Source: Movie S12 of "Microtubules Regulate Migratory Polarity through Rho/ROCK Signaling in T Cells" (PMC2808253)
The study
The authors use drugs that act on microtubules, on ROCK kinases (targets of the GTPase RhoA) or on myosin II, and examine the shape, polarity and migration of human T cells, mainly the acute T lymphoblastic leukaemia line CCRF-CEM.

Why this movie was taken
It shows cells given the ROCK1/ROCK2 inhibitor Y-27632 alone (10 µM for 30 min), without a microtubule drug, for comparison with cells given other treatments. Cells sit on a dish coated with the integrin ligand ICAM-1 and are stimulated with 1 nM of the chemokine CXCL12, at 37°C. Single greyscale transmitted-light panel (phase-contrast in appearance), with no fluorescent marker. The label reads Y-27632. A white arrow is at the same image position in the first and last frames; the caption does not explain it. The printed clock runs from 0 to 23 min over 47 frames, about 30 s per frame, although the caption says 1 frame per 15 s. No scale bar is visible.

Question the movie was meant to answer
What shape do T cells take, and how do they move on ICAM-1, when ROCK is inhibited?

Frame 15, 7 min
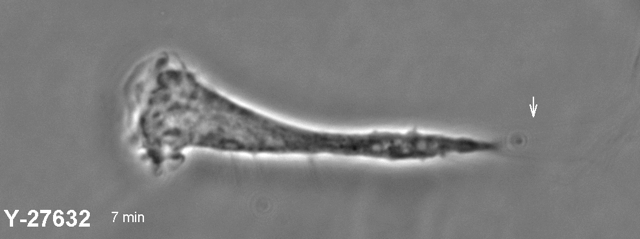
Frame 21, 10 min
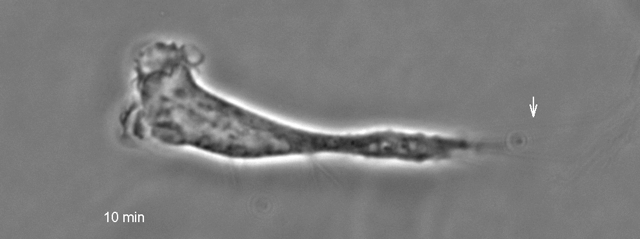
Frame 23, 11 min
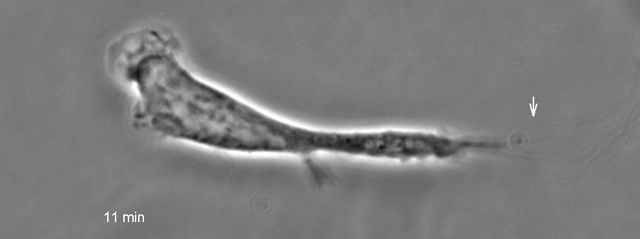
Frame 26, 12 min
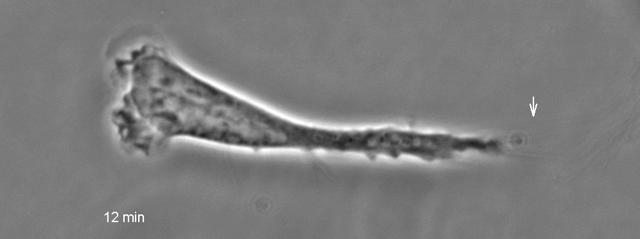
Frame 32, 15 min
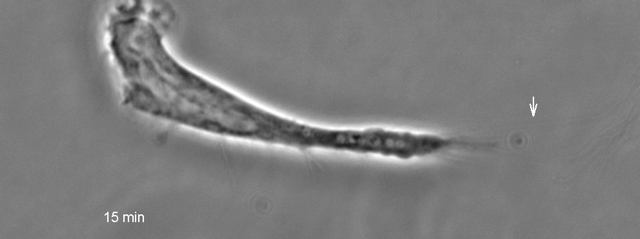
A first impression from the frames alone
The stalk refills with dark material at about the times the head widens or forks. Seen: the stalk becomes thicker and darker around frames 14-16, 24-28 and 45-47. The head is broad around frames 14-16, forked at 26-28 and T-shaped at 45-46. While one corner dominates (frames 29-32), the tail shortens instead. A partial counterexample is frames 39-41, when the head widens as the tail advances. Known: membrane tension and cytoplasmic flow can link distant parts of a cell. Inference: when the front splits, forward pull on the tail may drop and let cytoplasm run back into a tether that never released, so one end of the cell could report the state of the other. Focus change may explain part of the last episode.

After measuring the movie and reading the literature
Stuck T-cell tail re-darkens; link to head unproven
In one T cell with its ROCK enzymes blocked, the thin strand behind the stuck tail thickened and darkened again at least twice while the front was going from narrow to wide, but smaller tail jumps did not follow this pattern, so a link between the two ends is not shown.

First, what speaks against the link: of 7 scoreable backward jumps of the tail in this one cell, 3 are followed by clear widening of the head and 4 are not. No correlation survives allowance for lag choice, and none of four other movies could test it.

The cell crawls left with a ruffling head, a vesicle-filled tail and a thin stalk that stays stuck, the long attached tail the authors describe for Y-27632. Re-thickening of that stalk is real. A kymograph shows dark lumps appearing in the distal stalk at about frames 13 and 25, then sliding headwards for several frames. The first builds up over frames 11-15; the second roughly doubles stalk darkness between frames 24 and 25. A smaller extension occurs at 44-45. Focus is not the whole answer: stationary fibres keep normal contrast at 25-26 and 45-46 but fade in the truly defocused frames 4-8. Even so, cell sharpness dips at 13, 25-26 and 47, and dark signal summed over the tail rises about 10% at frame 25, so optics or flattening contributes. Darkness is not mass, and the source of the material is unknown.

In the two unclipped large refills the head is near a minimum just before (93 px at frame 12, 90 at 24), then widens to 126 and 137. Correlation in frames 9-31 is 0.48 at lag 0, 0.58 with the tail one frame ahead and -0.79 with the head three frames ahead; in 9-47 lag 0 gives 0.45, p=0.036, but p=0.09 for the best lag. This order disfavours the proposed sequence in which the front splits first and then lets the tail refill. Flow could not be tracked and tension cannot be measured here.

A cell in S9 (nocodazole, then Y-27632) also re-darkens its outer tail, gradually in frames 91-97; an earlier rise at 86-87 goes with a narrowing head, against the link. A long tail in S11 simply shortens.

I judge that the adherent tether repeatedly thickens and slips, with the front running an overlapping cycle of its own; adhesion slip is inferred. In the nearest paper opened, ROCK inhibition gives competing fronts, rear RhoA bursts and a tail that cannot retract. What remains is an unreported detail of a known phenotype and an unproven timing, worth testing only in many uncropped cells in steady focus.

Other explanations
1. First reader's model (front splits, pull drops, cytoplasm runs back). Needs: head change before refill, rearward flow, lower tension. The first test came out against it: correlation is positive at lag 0 and with the tail leading, negative with the head leading by 2-3 frames, and at frame 25 stalk darkness has peaked before the fork is widest at 28. Flow was attempted and failed (weak, erratic matches); tension cannot be measured. For it: the positive lag-0 correlation and 3 matched episodes. About 10%.
2. Front collapse or whole-cell flattening lets both ends expand. For: narrow head at 12 and 24, halo dip at 13 and 25-26. Against: the dip may be focus; 4 of 7 tail jumps lack head expansion; in S9 one refill goes with a narrowing head. About 18%.
3. Focus or optical thickness. For: dips at 13, 25-26, 47; frame 9 is such a case; tail darkness is not conserved at 24-25. Against: normal fibre contrast at 25-26 and 45-46; lumps travel for several frames. About 12% as the main cause.
4. Rear Rho/Rac oscillator, as modelled and measured with ROCK inhibitor in PMC7380942. Compatible with the best explanation, untested here. About 5% as a separate cause.

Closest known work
Nearest opened: PMC7380942 (passages). Same: Y-27632, competing lamellipodia, a tail that fails to retract, rear activity linked to the front through GTPases. Differs: MDA-MB-231 cells; passages read do not describe a tether refilling or its timing against head width. Left as possibly new: only the visible refill-and-slip of a stuck T-cell tether, and an unproven timing with the head.
PMC2808253 (source, passages): same long attached tail and ruffling front; no refilling.
PMC4848558 (opened, passages): Y-27632 elongates monocyte trailing ends; no refilling in passages read.
Not opened, abstract openings only: PMC4900667 (membrane tension as long-range inhibitor of secondary fronts in neutrophils), PMC13279283 (front Rac activates rear Rho through tension), PMC10150694 (leading-edge competition). Same general idea of distant coupling; no claim about their full text.
PMC3308728: tried, not in the collection.

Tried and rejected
First tail band was misplaced and crashed; redone at the right rows. First mask missed thin lamellipodia, replaced by texture masks and 12 definitions. Low circular-shift p values for frames 3-31 rejected: they include defocused frames 4-8 and a shared decline. Frame-9 tail jump rejected as refocus. Vesicle-flow cross-correlation gave weak peaks (0.29-0.82) and erratic shifts: flow neither shown nor excluded. Stage drift: mostly under 0.4 px to frame 37 except around refocus and frame 28; later values unreliable. S9 coupling not scored because the cell touches the left edge from about frame 94. On rechecking I corrected two statements of my first draft: 0.58 and 0.52 are lag +1 values, not lag 0; and the S9 darkening is gradual in 91-97, not abrupt.

